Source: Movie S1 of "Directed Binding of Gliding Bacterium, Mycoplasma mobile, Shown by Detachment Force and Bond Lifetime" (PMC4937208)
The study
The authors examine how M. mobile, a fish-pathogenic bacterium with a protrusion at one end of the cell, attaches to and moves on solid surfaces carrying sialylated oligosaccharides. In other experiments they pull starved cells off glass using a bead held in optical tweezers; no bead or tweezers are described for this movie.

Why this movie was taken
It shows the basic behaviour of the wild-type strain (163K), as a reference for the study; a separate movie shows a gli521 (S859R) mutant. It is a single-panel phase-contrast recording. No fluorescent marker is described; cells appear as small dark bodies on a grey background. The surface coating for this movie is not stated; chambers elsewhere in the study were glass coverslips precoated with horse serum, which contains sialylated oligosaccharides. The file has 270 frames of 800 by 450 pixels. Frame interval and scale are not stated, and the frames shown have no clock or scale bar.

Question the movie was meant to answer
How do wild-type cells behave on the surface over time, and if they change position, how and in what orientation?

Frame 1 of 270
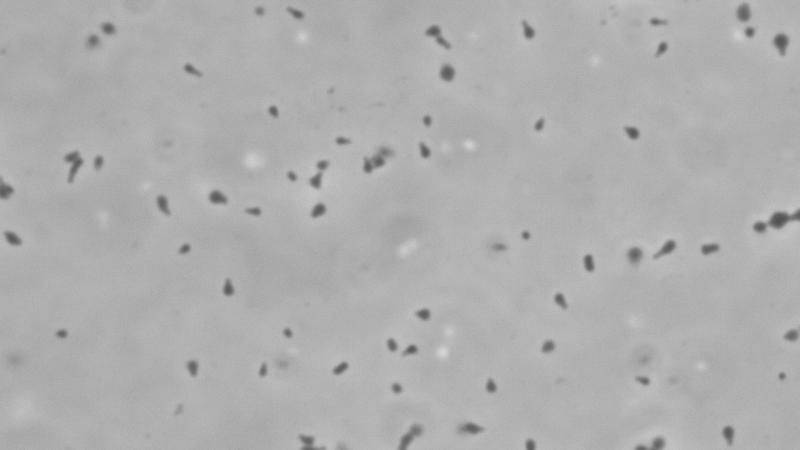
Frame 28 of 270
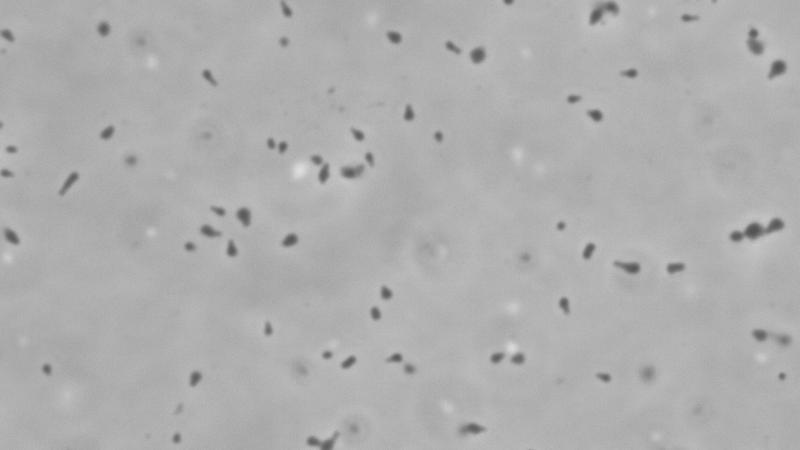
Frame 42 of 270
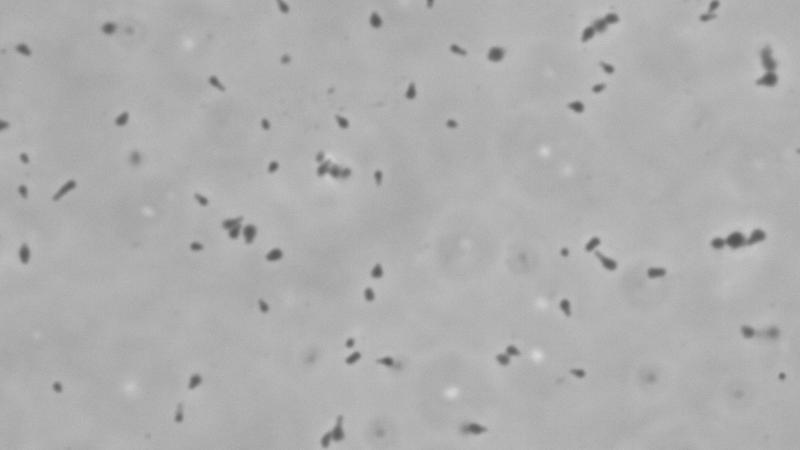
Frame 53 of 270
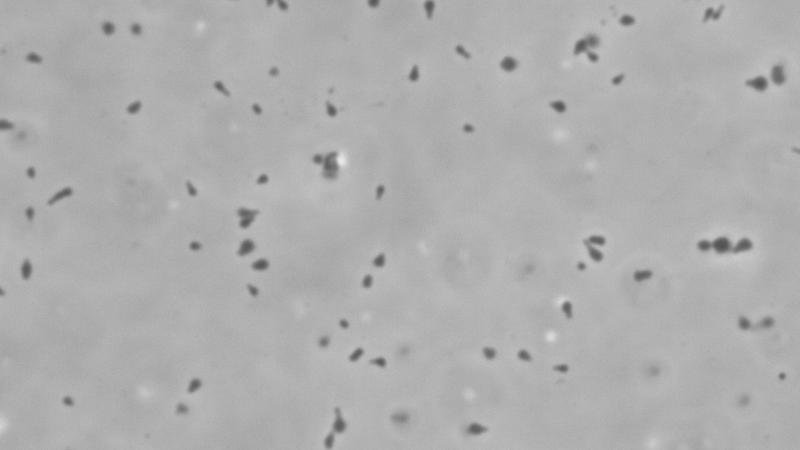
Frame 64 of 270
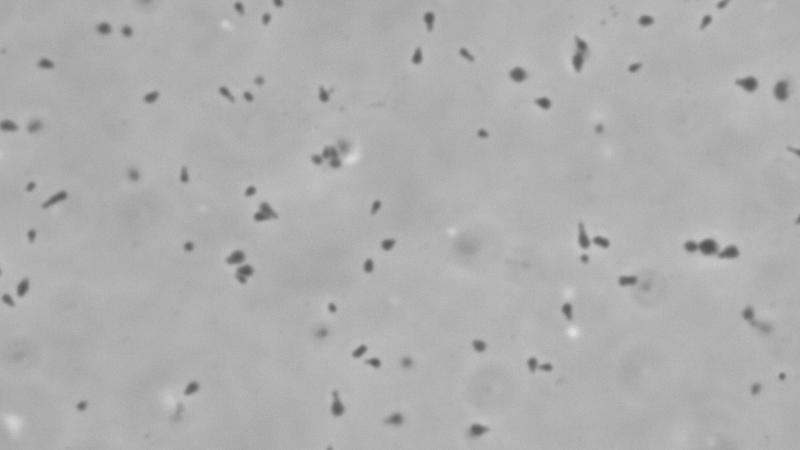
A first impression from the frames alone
A set of steadily creeping cells moves at roughly a quarter to two-fifths of the typical glider's pace. Frames: these cells are neither fixed nor typical. Each stays sharp, moves continuously for a hundred frames or more, and keeps a slow pace that differs little between them by eye. The thin cell at upper right creeps taper-first from about frame 104 to 270. The rod below centre advances almost uniformly all movie. The three-cell chain, with a larger load, is about three times faster, so body drag is unlikely to explain the slowness. The notes lumped some of these with 'nearly stationary' cells. Inference: this could be a second motility state, with fewer working legs, more legs holding as brakes, lower ATP, or cells preparing to divide.

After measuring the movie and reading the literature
A persistent slow minority among gliding mycoplasma cells
In one movie of crawling Mycoplasma mobile, 14 of 88 tracked single-cell paths form a separate slow group at about a third of the usual speed, and these slow cells tend to be longer; a mutant movie shows a similar but less clean split.

What is untested comes first: nothing in these movies reports legs, ATP or division, so the cause of slow gliding is open, and 'second motility state' goes beyond the data.

Mycoplasma mobile glides on flexible legs that catch sialylated sugars on glass. The first reader saw some cells creeping at a quarter to two-fifths of the usual pace. That is there. Of 88 sharp, directed, roughly single-cell tracks, most cluster near 1.5 pixels per frame and 14 lie below 0.75, with two empty bins between 0.8 and 1.0. One peak is rejected at p=0.008. The six named cells run at 0.22-0.37 of typical, and four others belong with them, at 0.15-0.46. So there is a slow group, but not one slow pace. Fixed objects read 0.01-0.13. All 10 long slow tracks stayed slow. Neighbours do not explain it, nor does load, since a three-cell chain runs at 0.88 of typical.

The one other usable movie, the mutant, repeats the split at about 0.82 and 0.3, but less cleanly: intermediate speeds occur and seven tracks mix slow and fast stretches, three of the five viewed at the image edge. Persistence is therefore claimed for the wild-type movie only.

Speed goes with shape. Slow cells are more elongated in both movies, also at matched area: 9 of 26 elongated wild-type tracks are slow against 4 of 52 compact ones, and 19 of 49 against 3 of 41 in the mutant. Slow forms include small bodies with a long leading neck and blunt, two-lobed rods. Against a simple rule, 17 of 26 elongated wild-type tracks are fast, fast cells show no trend with aspect, and front-back skew reverses between movies. The p values are uncorrected and treat track fragments as independent.

My best reading, about 35%, is altered or opposed gliding machinery around division; PMC6935860 reports machineries at both poles in some cells preparing to divide. Low energy, body adhesion, touching pairs and slow clones remain open. The movie may last only about nine seconds, if at video rate.

The source paper gives average speeds only (Figs 1, 2, 5; supplements; Figs 3 and 4, on tweezer forces, unopened). The nearest opened paper, PMC7052211, fits one Gaussian. What is left as new is the slow group and its link to elongation, provisionally, because the study of elongated cells could not be opened.

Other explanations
1. Low energy or damaged cells, shape only correlated (about 20%). For: the paper's starved cells stop and glucose restarts them. Against: little decline within the movie and a gap rather than a continuum. Untested. 
2. Body or neck sticking to glass (about 20%). For: slow cells are long; non-specific binding occurs on BSA glass. Against: motion looks smooth. Untested. 
3. Two touching cells counted as one, or a still-joined pair (about 10%). For: slow rods are two-lobed and mutant dumbbells and boomerangs could be pairs. Against: tapered slow cells are single; pair-like track 70 runs at 1.57. Not excluded for rods. 
4. Slow clones in the culture (about 10%). Untestable here. 
5. Hydrodynamic drag or load (under 3%): chain track 29 (area 627) and large cell 12 (area 212) run at 1.34, though the chain's ratio is 0.88, not 1, and speed falls weakly with area among fast cells (rho -0.37 wild type, -0.27 mutant). 
6. Tracking or selection artefact (under 5%): fixed-object control and frame-by-frame viewing. 
7. One broad distribution or frequent switching: opposed in wild type within this movie only; possibly about 9 s if 30 frames/s (inferred). Slower switching is open, and in the mutant 7 mixed tracks weaken it.

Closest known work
Nearest opened: PMC7052211 (passages; figure not viewable): M. mobile gliding speed distribution, n=120, fitted with one Gaussian. Same organism and assay type; no slow group or shape relation in the passages read. Left as new: a separate slow group within one field, and its statistical link to elongation. 
PMC6935860 (passages): cells preparing to divide sometimes have machineries at both poles, pulling oppositely in detergent-elongated cells. Offers a mechanism; no speed split in untreated cells in the passages read. 
PMC6068192 (passages): rotary ghosts slowed by sialyllactose; no live slow group. 
PMC4923136 (passages): second organelle and division in M. pneumoniae, a different machinery. 
PMC3256606 (elongated M. mobile cells), PMC5883615 and PMC134919: tried, not in the open collection. The first could contain this result.

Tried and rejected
Rejected: drift and splices, load, neighbour contact, strict shape rule. 
Measurements against my reading: mutant gap filled and 7 mutant tracks mixing slow and fast blocks; of the five viewed, 91, 84 and 241 enter at the image edge and 182 starts in contact, but 110 creeps with a clear gap from its neighbour and then shifts suddenly as it blurs; 11 and 181 were not viewed. Skew reverses between movies; no aspect trend among fast wild-type cells; area-matched length is not significant in wild type (p=0.065); maximum width does not differ in wild type (p=0.97); area is not different in mutant (p=0.21) and only p=0.042 in wild type. Body-to-motion angle is larger in slow cells (11 against 6 degrees; mutant 12.5 against 5.6), possibly because slow headings are noisier. Three Gaussians fit worse than two in wild type; in the mutant three fit better, the third being one track. Some slow tracks are poor examples: 135 is an edge sliver, 125 a small round object, 2 and 37 short. Mutant cells look larger in pixels; scale is unknown, so only within-movie comparisons are used.

